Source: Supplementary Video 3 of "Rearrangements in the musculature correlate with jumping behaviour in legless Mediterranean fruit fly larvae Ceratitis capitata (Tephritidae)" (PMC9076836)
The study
The authors use high-speed video, scanning electron microscopy and muscle staining to study how third-instar larvae of Ceratitis capitata, which have no legs but can jump, prepare for and carry out a jump. Earlier work had reported that the larva curls into a loop and holds its tail end with its mouth hooks before jumping.

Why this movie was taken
To see the head and tail ends close up, from below. One wild-type (strain EgII) larva rests on a cover slip above an inverted stereo microscope fitted with a high-speed camera, lit from below and above. Single panel, greyscale, no stain or fluorescent marker. The paper names the mouth hooks, the caudal segment, the posterior spiracles and residual liquid from cleaning the larva. Stated frame rate 2000 fps (0.5 ms per frame); the printed clock runs from 0 to 0.919 s. Playback is slowed near the end, and many file frames are repeats. No scale given.

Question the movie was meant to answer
Where are the mouth hooks relative to the caudal segment over time, and what happens to them and to the nearby body surface around a jump?

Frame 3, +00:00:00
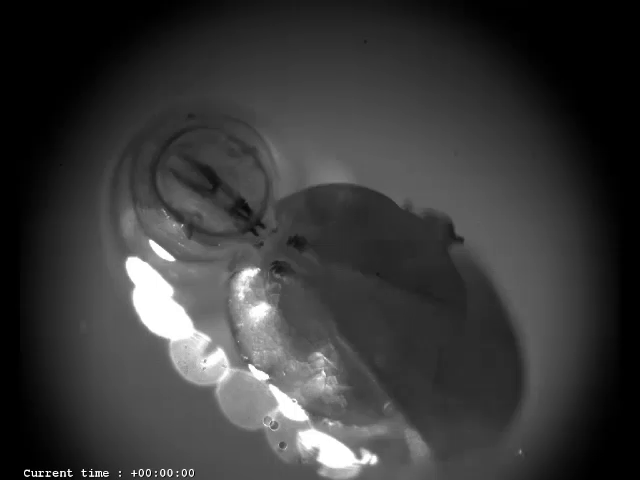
The larva is already bent into a loop, with its head end brought up to its tail, but its mouth hooks have not yet latched. It is a hydrostatic animal: body-wall muscles act on a flexible cuticle around pressurised haemolymph and gut, so with no legs, any force must come from the trunk itself. In the head, the dark, sclerotised cephalopharyngeal skeleton shows through the translucent anterior segments as paired rods ending in the mouth hooks, which are normally swung by their own muscles for feeding and crawling. Beyond their tips, across a narrow gap, the paired dark marks are probably the posterior spiracles, the tracheal openings of the caudal segment.

Earlier work on this species reported that the mandibles anchor the loop at the tail, so that internal pressure can build until the loop is let go [reviewed in PMC8769368]. The movie tests where the hooks sit and what they and the nearby cuticle do.

Here the hooks are retracted and lie close together. Their tips barely reach the edge of the head, stop short of the caudal margin, and are about one and a half spiracle spacings from the spiracles. The loop is therefore probably held by the trunk muscles at this moment. One still cannot show how much tension they carry. The bright ovals, roughly one per segment, are probably glossy bulges of the body wall. The dark ring around the head may be a skin fold or the edge of residual liquid between head and glass.

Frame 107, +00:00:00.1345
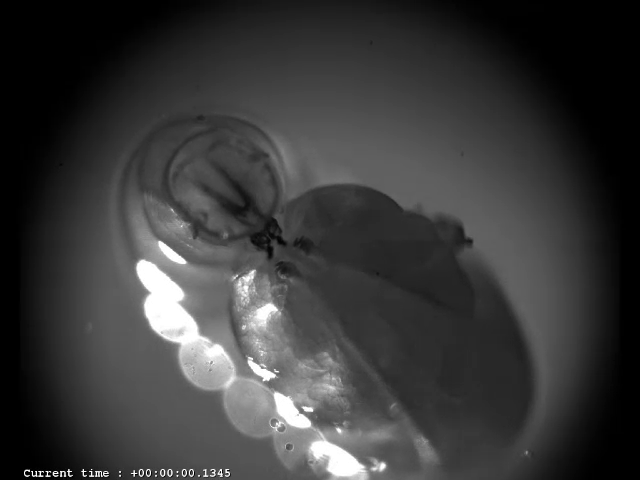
The larva is now setting its mouth hooks on its tail, which is probably the moment of latching. For the first 30 ms or so the cephalopharyngeal skeleton barely moves, then over roughly the next 80 ms it slides forward in the head. The paired hook tips, still close together, reach the caudal margin at about 0.05 to 0.06 s. From about 0.074 s they cross it and swing apart, and by about 0.11 s they are widely splayed over the caudal face. Their distance to the posterior spiracles has dropped to less than half of its starting value, and they now lie just on the head side of the spiracles.

Tens of milliseconds suits muscle-driven motion better than elastic release. In Drosophila larvae, elevator and depressor muscles move the hooks, and dorsal protractors tie the head skeleton to the body wall and tilt the head [PMC4529123]; comparable muscles are probably at work here, perhaps helped by internal pressure. A reach across the margin followed by spreading is what a hook being planted in cuticle would look like, rather than a simple feeding sweep. The hooks overlap the tail in this view, but whether the tips pierce, pinch or only press the cuticle cannot be seen.

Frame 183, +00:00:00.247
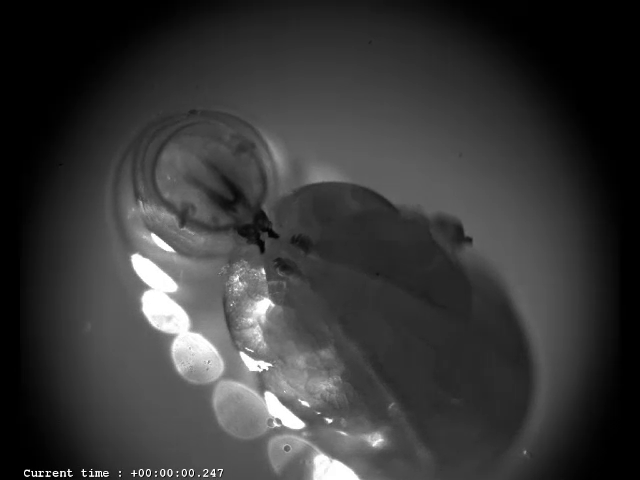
The larva has finished its reach, and its planted mouth hooks now begin to slide away from the posterior spiracles. From 0.1345 to 0.247 s the hooks stay protracted and splayed, so their muscles are probably still active. The head drifts slowly back, carrying the hooks with it, while the spiracles hardly move. The distance from hook tips to spiracles grows by about 40%, yet the tips remain over the caudal face. That suits hooks dragged along the caudal cuticle toward its margin, or cuticle being stretched between hooks and spiracles; loose hooks drawn back over the tail would look similar.

The flank beside the spiracles bulges a little toward the head, and its sharp inner border now runs up toward the lower hook. A hook tugging the cuticle into a ridge could do this, but so could trunk muscles raising pressure or shifting fluid inside the body.

Along the outer flank, the bright segment bulges narrow and some draw apart, as expected if the body wall is changing shape between folds. The drift is slow and looks like active muscular work; nothing here resembles sudden elastic release.

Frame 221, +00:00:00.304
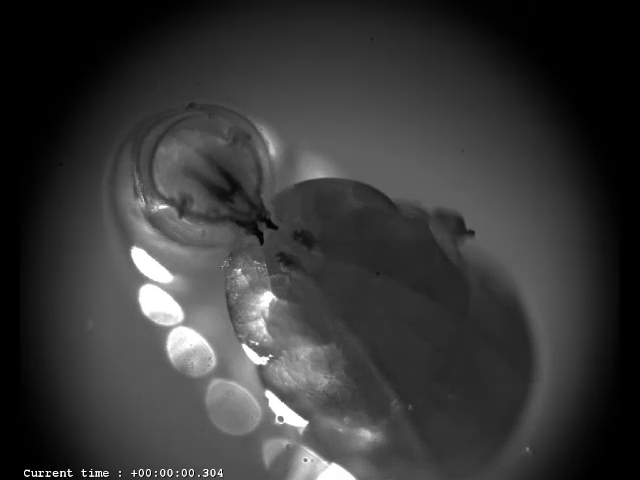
The mouth hooks keep sliding along the tail as the larva draws its head back with slow trunk movement. Over these 57 ms the head continues its drift, carrying the splayed hooks. The spiracles now follow, but only about half as far, so the hook-to-spiracle distance grows by another fifth, slightly faster than before. That the caudal segment follows at all fits a mechanical link through the hooks, although the whole hind body shifts the same way and trunk muscles could be moving both ends. The border of the tail flank still points up to the lower hook, which would suit cuticle raised into a ridge there.

The ring around the head tapers toward the hooks, and the hook bases look less exposed. If that ring is liquid held between head and glass, it is being reshaped as the head shifts; if it is a skin fold, soft tissue is sliding forward around the hooks.

Nearest the head, a bright segment bulge shrinks away and its neighbours narrow, consistent with the front segments lifting or reshaping. The gradual pace again favours muscular loading over stored-energy release.

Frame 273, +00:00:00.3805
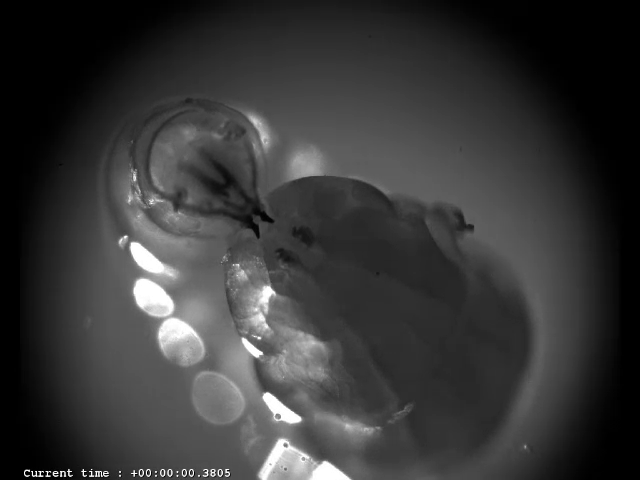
The larva is still reshaping its loop with trunk muscles while the mouth hooks continue to slide away from the posterior spiracles. The head keeps drifting and the spiracles follow by a smaller amount, so the hook-to-spiracle distance is now about twice what it was when the hooks were first splayed. The hooks have not lost the tail: both tips still overlap the caudal face, and the narrowing end of the tail flank now reaches the lower hook. A band of caudal cuticle drawn toward the hooks in this way fits a sliding grip that raises a ridge, though overlap alone could look similar.

The front half of the body now bows outward from the tail half. Its row of bright bulges, spaced roughly like body segments, shifts sideways, most strongly toward mid-body. Uneven shortening of longitudinal muscles, with fluid pressure keeping the trunk firm, could cause this; a slight roll on the glass could too.

The ring around the head narrows further toward the hooks, which may be liquid being drawn in rather than the head changing shape. A small bright bulge reappears nearest the head, so the front segments are not simply lifting off. The gradual pace gives no sign of release.

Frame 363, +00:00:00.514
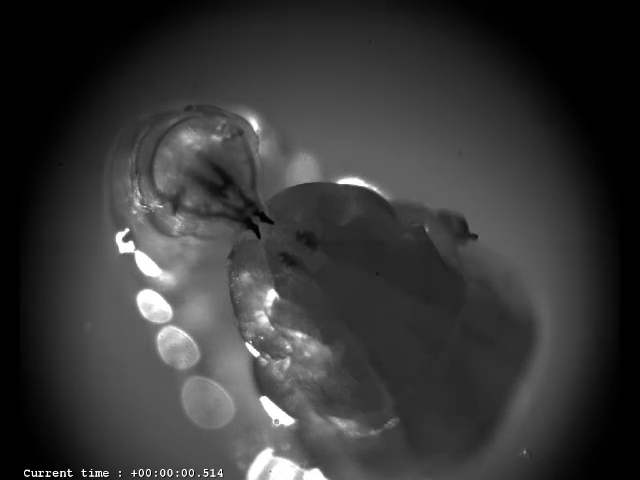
The larva is tightening its trunk while the slide of its mouth hooks slows to a creep. The hooks stay protracted, splayed and almost stationary, while the spiracles and caudal edge retreat slightly, so the hook-to-spiracle distance still grows, at roughly a third of its earlier rate. The narrow end of the tail flank stays with the lower hook. A slower slide would follow if the hooks were now catching on firmer or more tightly drawn cuticle, but weaker pulling by the head would also explain it.

A small dark notch appears on the edge of the tail flank, a short way behind the hooks. It may be the start of a fold in cuticle under strain. The flank also narrows near its tip and looks more crumpled farther along.

Along the front half of the body, the bright segment bulges shrink and crowd together slightly, and the mid-body ones move farther from the tail half. Longitudinal muscle shortening, with fluid redistributed inside the trunk, is a likely cause, though rolling could contribute. The ring around the hook skeleton draws in as well. Any build-up of tension or pressure remains a guess.

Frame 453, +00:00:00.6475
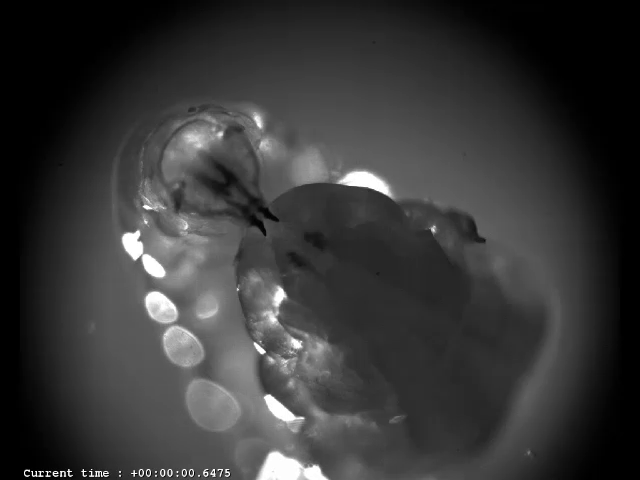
The larva is still straining slowly, and head and tail now move almost as one unit. Mouth hooks, spiracles and front body segments all drift the same way, while the hook-to-spiracle distance creeps up by only about a tenth. Shared movement suits either a whole-body shift or a mechanical link at the junction.

The narrow end of the tail flank stays with the lower hook as both move, so the hooks are probably still holding caudal cuticle. Farther along the flank edge, the dark notch has become a small pointed fold, as expected if cuticle is being drawn toward the hooks; bending of the tail alone could also crease it. No clear pit marks the tips, so how they hold is not shown.

The far side of the trunk moves outward more than the head. Muscle contraction redistributing internal fluid is probable. The ring around the hook skeleton continues to shrink, while the two sides of the head do not close in with it, which suits receding liquid better than a narrowing head. A bright patch sharpens inside the loop, perhaps a body surface nearing the focal plane. Nothing has released.

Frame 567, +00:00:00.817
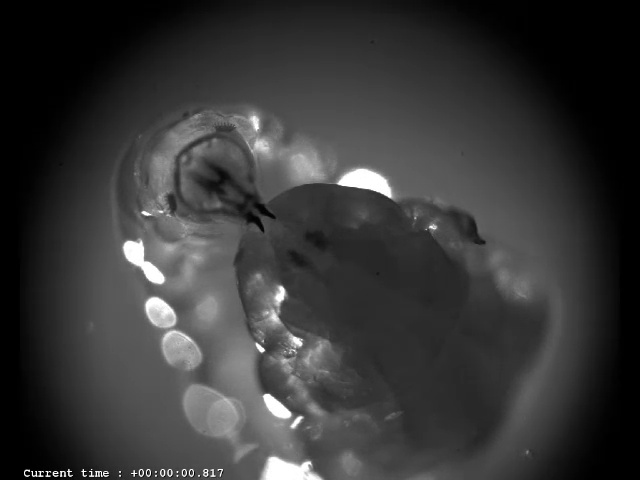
The larva now seems to be drawing its front segments back while the mouth hooks stay nearly put, as loading against an anchored tip might look, with no release yet. Hooks and posterior spiracles barely move, their distance opens by only about a tenth, and the caudal margin still meets the lower hook. The two hook tips come about 15% closer together, so their spread is beginning to ease. The pointed fold on the tail flank persists. Meanwhile the nearest bulges along the front body shift away from the head and crowd a little, which fits longitudinal muscle shortening.

Two dark, comb-edged structures now stand out on either side of the head. They are probably the anterior spiracles, which in this species carry 9 to 12 small tubules in a single row [PMC4714082]. They lay at or inside the dark ring earlier and now lie outside it. A ring that passes over fixed anatomy is not the outline of the head, so it is probably the edge of residual liquid receding toward the hooks, leaving a broader belt of thoracic cuticle dry. A held grip looks more plausible, but is still not directly seen.

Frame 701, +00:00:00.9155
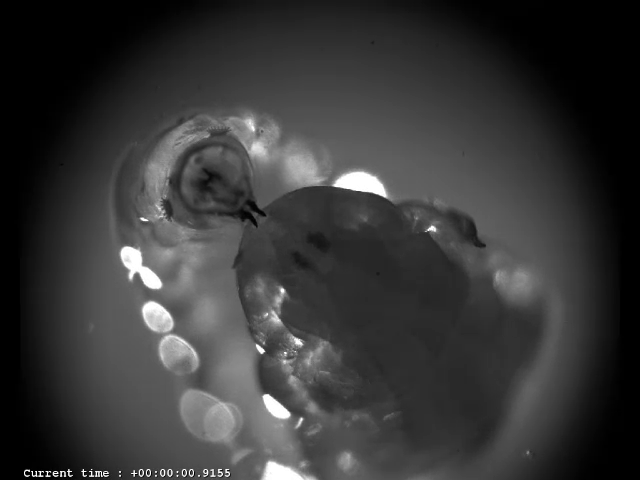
The larva's mouth hooks make a quick backward step along the tail, the clearest sign so far that a loaded grip is close to giving way. After creeping until about 0.90 s, they move away from the posterior spiracles about ten times faster for the next 10 to 15 ms, with about half of the step in the first 5 ms. They then stay almost still for the last millisecond before 0.9155 s. Their tips draw closer together, while the spiracles shift only slightly, so the hook-to-spiracle distance is now about three times its smallest value.

The caudal outline follows the hooks and still meets their tips, which now sit at the margin itself. This suits hooks sliding through the cuticle toward the rim, with the margin drawn out after them. A last muscular pull by hook depressors, skeleton retractors and trunk muscles could drive the step; a partial slip of the grip could also produce it. The more compact skeleton suits some head tilting, which could exaggerate the movement. Overlap without penetration remains possible.

The pointed fold on the tail flank is sharper, probably strained cuticle. At 0.9155 s the loop is still closed, and nothing has released.

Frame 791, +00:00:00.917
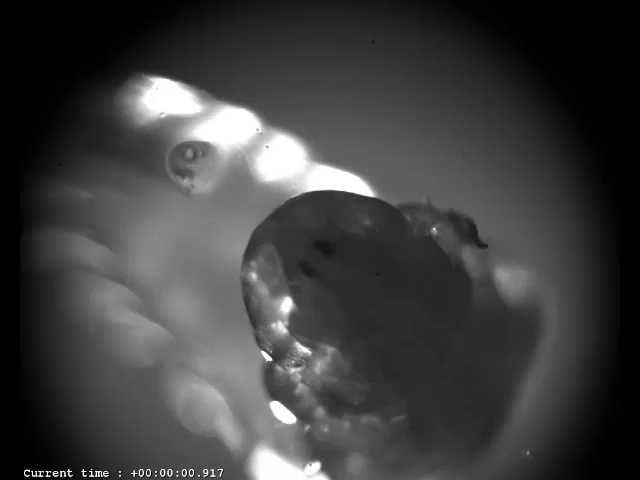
The larva has let go of its tail, and the load held for hundreds of milliseconds starts to unwind within a single 0.5 ms interval. At 0.916 s the hooks still meet the caudal margin. By 0.9165 s they are smeared into two parallel streaks leading directly away from it, and the head has left its place by 0.917 s.

The drawn-out caudal margin rounds up at once, the pointed fold vanishes, and over 1 ms the posterior spiracles jump away from the head by about a third of their own spacing. This is strong evidence that the hooks had been holding the tail under load as a latch. The jump is much smaller than the earlier widening between hooks and spiracles, so most of that widening was probably sliding rather than stretched cuticle. The motion starts at the head and reaches mid-body half a millisecond later, too fast for fresh muscle contraction; energy was probably stored in tensed muscle, cuticle and pressurised fluid. After the long slide to the margin, slipping off the rim is the simplest reading, though active unhooking is not excluded.

The tail stays sharp, so take-off is not yet shown. The small drop left inside the place of the head's dark ring is probably residual liquid on the glass, so the ring was probably its edge.

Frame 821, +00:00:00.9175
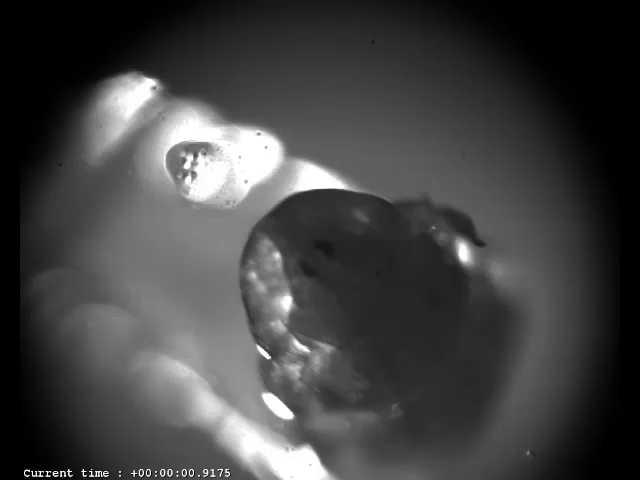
The recoil is still passing through the trunk, while the tail end stays down. In this half-millisecond the bright segment bulges on both edges of the blurred trunk are displaced and change shape. The caudal outline and posterior spiracles hold almost the same position, though the spiracles look fainter. The hind body is starting to respond: its far outline draws inward and the creased tail flank smooths a little, as expected if tension is leaving the cuticle. So the front and middle of the body move first and the tail follows, probably driven by stored strain and internal pressure, since new muscle contraction could not act this fast.

The mouth hooks cannot be picked out now, so nothing more can be learned here about how they came free. The drop stays fixed and lights up as the trunk shifts behind it, which supports residual liquid on the glass; the bulges instead slide past fixed specks, as body surfaces should. Take-off is not yet visible.

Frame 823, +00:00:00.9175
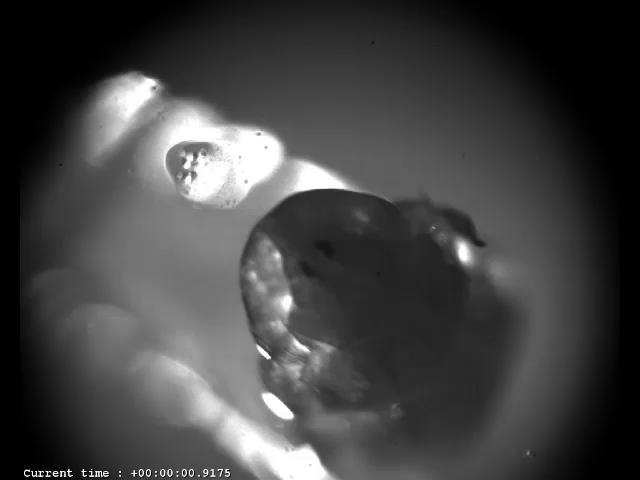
The larva does not visibly change here, because the clock still reads 0.9175 s and this is a repeat of the same captured instant. The hold is slowed playback, not a pause in the recoil, so it says nothing about the speed of release or about when the tail leaves the glass.

The held instant does show how unevenly the body has unloaded about 1 ms after the hooks came free. The front and middle of the trunk are blurred, through fast motion, lifting out of focus, or both. The caudal segment, with its posterior spiracles, is still sharp and close to the glass. Fine parallel creases remain on the tail flank, so the hind cuticle is probably still folded by the bend and the hind body has yet to straighten fully. Take-off is still not shown.

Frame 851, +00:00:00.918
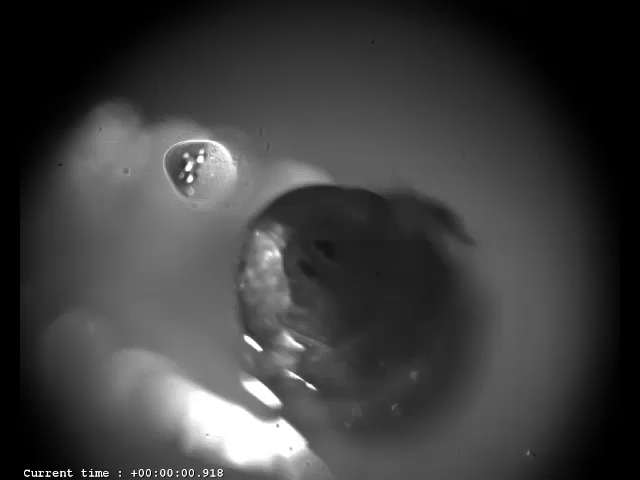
The larva's recoil now reaches the hind body, and the trunk is probably rising off the glass, with the tail end perhaps the last part near it. In this half-millisecond the front segments nearest the drop dim and blur while the drop stays fixed and sharp, so these segments have probably moved away from the focal plane. Fast motion could add to the blur.

The hind body's far outline draws well inward and softens, leaving a rounder silhouette, while the posterior spiracles hardly shift. That suits a trunk swinging up over the tail, so that the hind body is seen more end-on, though straightening of the bend or a roll could look similar. New slit-like highlights along the creased tail flank suggest its folds are changing shape as the bend unloads.

The softening caudal outline may mean the tail is starting to lift, but the spiracles remain visible in place, so full take-off is not yet shown. Stored strain, pressure and body momentum still best explain this speed.

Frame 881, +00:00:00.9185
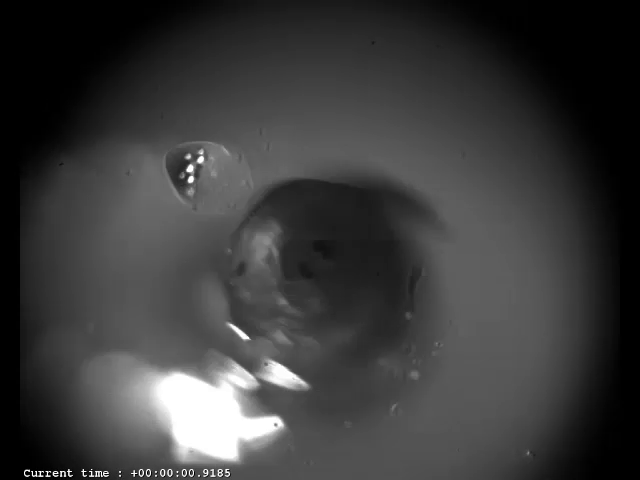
The larva is peeling off the glass from the front backward, leaving mainly the tail end near it. In this single 0.5 ms step, the last hazy front segments beside the drop fade away, while the drop stays in place with its full outline clearer. The far edge of the hind body draws in again, and more small, fixed droplets stand out along the strip it vacates. They are probably residual liquid, so the region near the glass seems to be shrinking.

The posterior spiracles hardly shift, though the flank beside them dims and changes texture. On the tail flank, the slit-like highlights broaden and separate, suggesting that folds made by the bend are opening or rotating. This supports a trunk swinging up over a tail that may act as a pivot, carried by released strain and momentum, although roll remains possible. The near-stationary spiracles weaken my earlier hint that the tail was lifting; take-off is still not shown.

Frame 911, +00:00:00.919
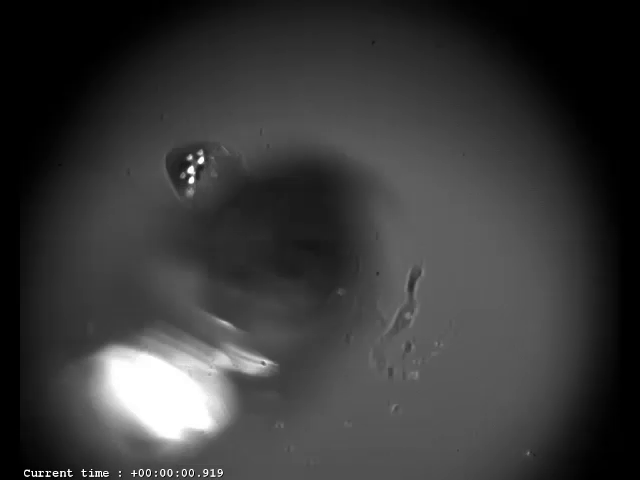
The larva is now lifting at its tail end, and take-off is likely at or just after this instant, about 2.5 to 3 ms after the hooks came free. In one 0.5 ms step the hind body loses its sharp outline, the posterior spiracles and tail creases can no longer be seen, and the dark silhouette shifts toward the side where the head lay. Specks and droplets on the glass stay sharp, so most of the tail has moved out of the focal plane, though motion blur also contributes. A view from below cannot show height or rule out a last point of contact: in the study's side-view movie of another larva, the trunk swings up over the tail, which stays on the ground for about 3 ms after release before lifting last.

An irregular film stays where the hind edge lay, probably residual liquid whose adhesion the lifting tail overcame. The smeared segment reflections suggest that the trunk is still swinging.

The sequence is best explained by slow muscular loading against a hook-held tail, hooks sliding to its rim and coming off, then recoil from front to back, with the tail leaving last, perhaps after pushing against the glass. Where the energy was stored, and whether the hooks slipped or were actively freed, remains unresolved.

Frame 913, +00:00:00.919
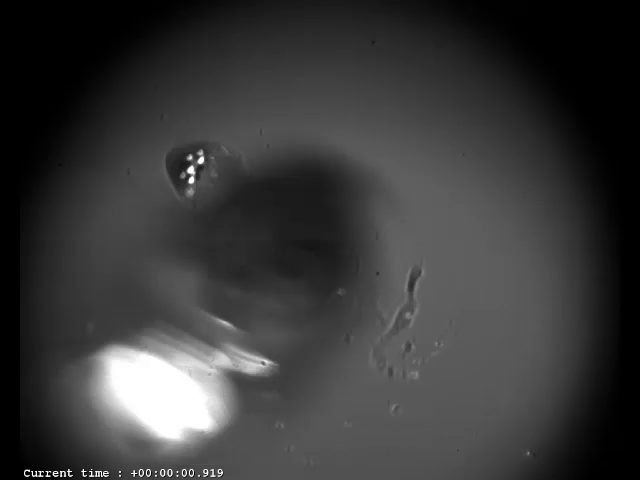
The larva does not visibly change here: the clock still reads 0.919 s and the blurred trunk, its reflections and the liquid left on the glass all match the previous view. This is the same captured instant held by the slowed playback, so it does not mean that the body hovers or that the recoil has ended.

The held instant still shows the larva as a defocused silhouette above sharp droplets, about 2.5 to 3 ms after the hooks came free. Its sharp contact outline is gone, which makes take-off likely, but a last point of contact could be hidden in the blur. A push by the tail against the glass also remains a guess, since this view from below shows neither force nor height.

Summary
The larva is a legless hydrostat: body-wall muscles act on flexible cuticle around pressurised fluid. At 0 s it was already looped, but its mouth hooks were retracted and stopped short of the tail. Between about 0.05 and 0.11 s the hooks reached the caudal margin, crossed it and splayed just on the head side of the posterior spiracles; this is probably latching. They then slid away from the spiracles, quickly until about 0.38 s and slowly afterwards, while the end of the tail flank stayed with the lower hook, a fold grew on the flank and the trunk reshaped. From about 0.90 s the hooks made a quick step to the margin.

Between 0.916 and 0.9165 s the hooks left the tail and the caudal margin rounded up. Front and middle trunk recoiled first, then the hind body. By 0.919 s the tail was defocused, so take-off is likely. Slow muscular loading, a sliding hook latch and rapid elastic recoil best explain the sequence. Tension, pressure and the site of energy storage were not measured.

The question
The movie answers most of it: hook position and timing are clear, gripping is inferred. The hook-to-spiracle distance falls to less than half of its starting value by 0.1345 s, then grows about threefold by 0.9155 s, while the tips overlap the caudal segment throughout. The nearby cuticle responds: the flank narrows up to the lower hook by 0.38 s, a notch on its edge appears by about 0.51 s and becomes a pointed fold, and the margin is drawn out to the hooks at the end. At 0.9165–0.917 s the margin rounds up, the fold vanishes and the spiracles jump away by about a third of their spacing, which strongly supports a loaded latch. That jump is far smaller than the earlier widening, so the hooks probably slid along the cuticle and slipped over the rim. No frame resolves the contact itself, so piercing or pinching, and slipping or active unhooking, remain undecided.

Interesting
First, the hooks move about ten times faster for 10 to 15 ms from about 0.90 s, then hold nearly still for about 1.5 ms before release. This could be a final pull, a trigger or a partial slip. I am fairly sure of the motion, though head tilt may exaggerate it, and unsure of its role. Recording from or silencing the hook muscles would test this.

Second, the dark ring around the hook skeleton shrinks over hundreds of milliseconds, passes over the anterior spiracles, and leaves a drop behind after release. It is probably the edge of receding liquid, not head tissue; I am fairly confident. Why it recedes is open: the head may tense or lift, or liquid may be drawn away. Filming dry larvae, or interference imaging of the contact, would separate these.

Third, the tail stays sharp until 0.9185 s, 2 to 2.5 ms after release, then leaves liquid behind. In the side-view movie of another larva the tail is also the last part to leave the ground, so a pivot or push-off point is likely. Whether it pushes, and whether wet adhesion delays lift, is a guess. A force plate and varied surface wetness would test it.

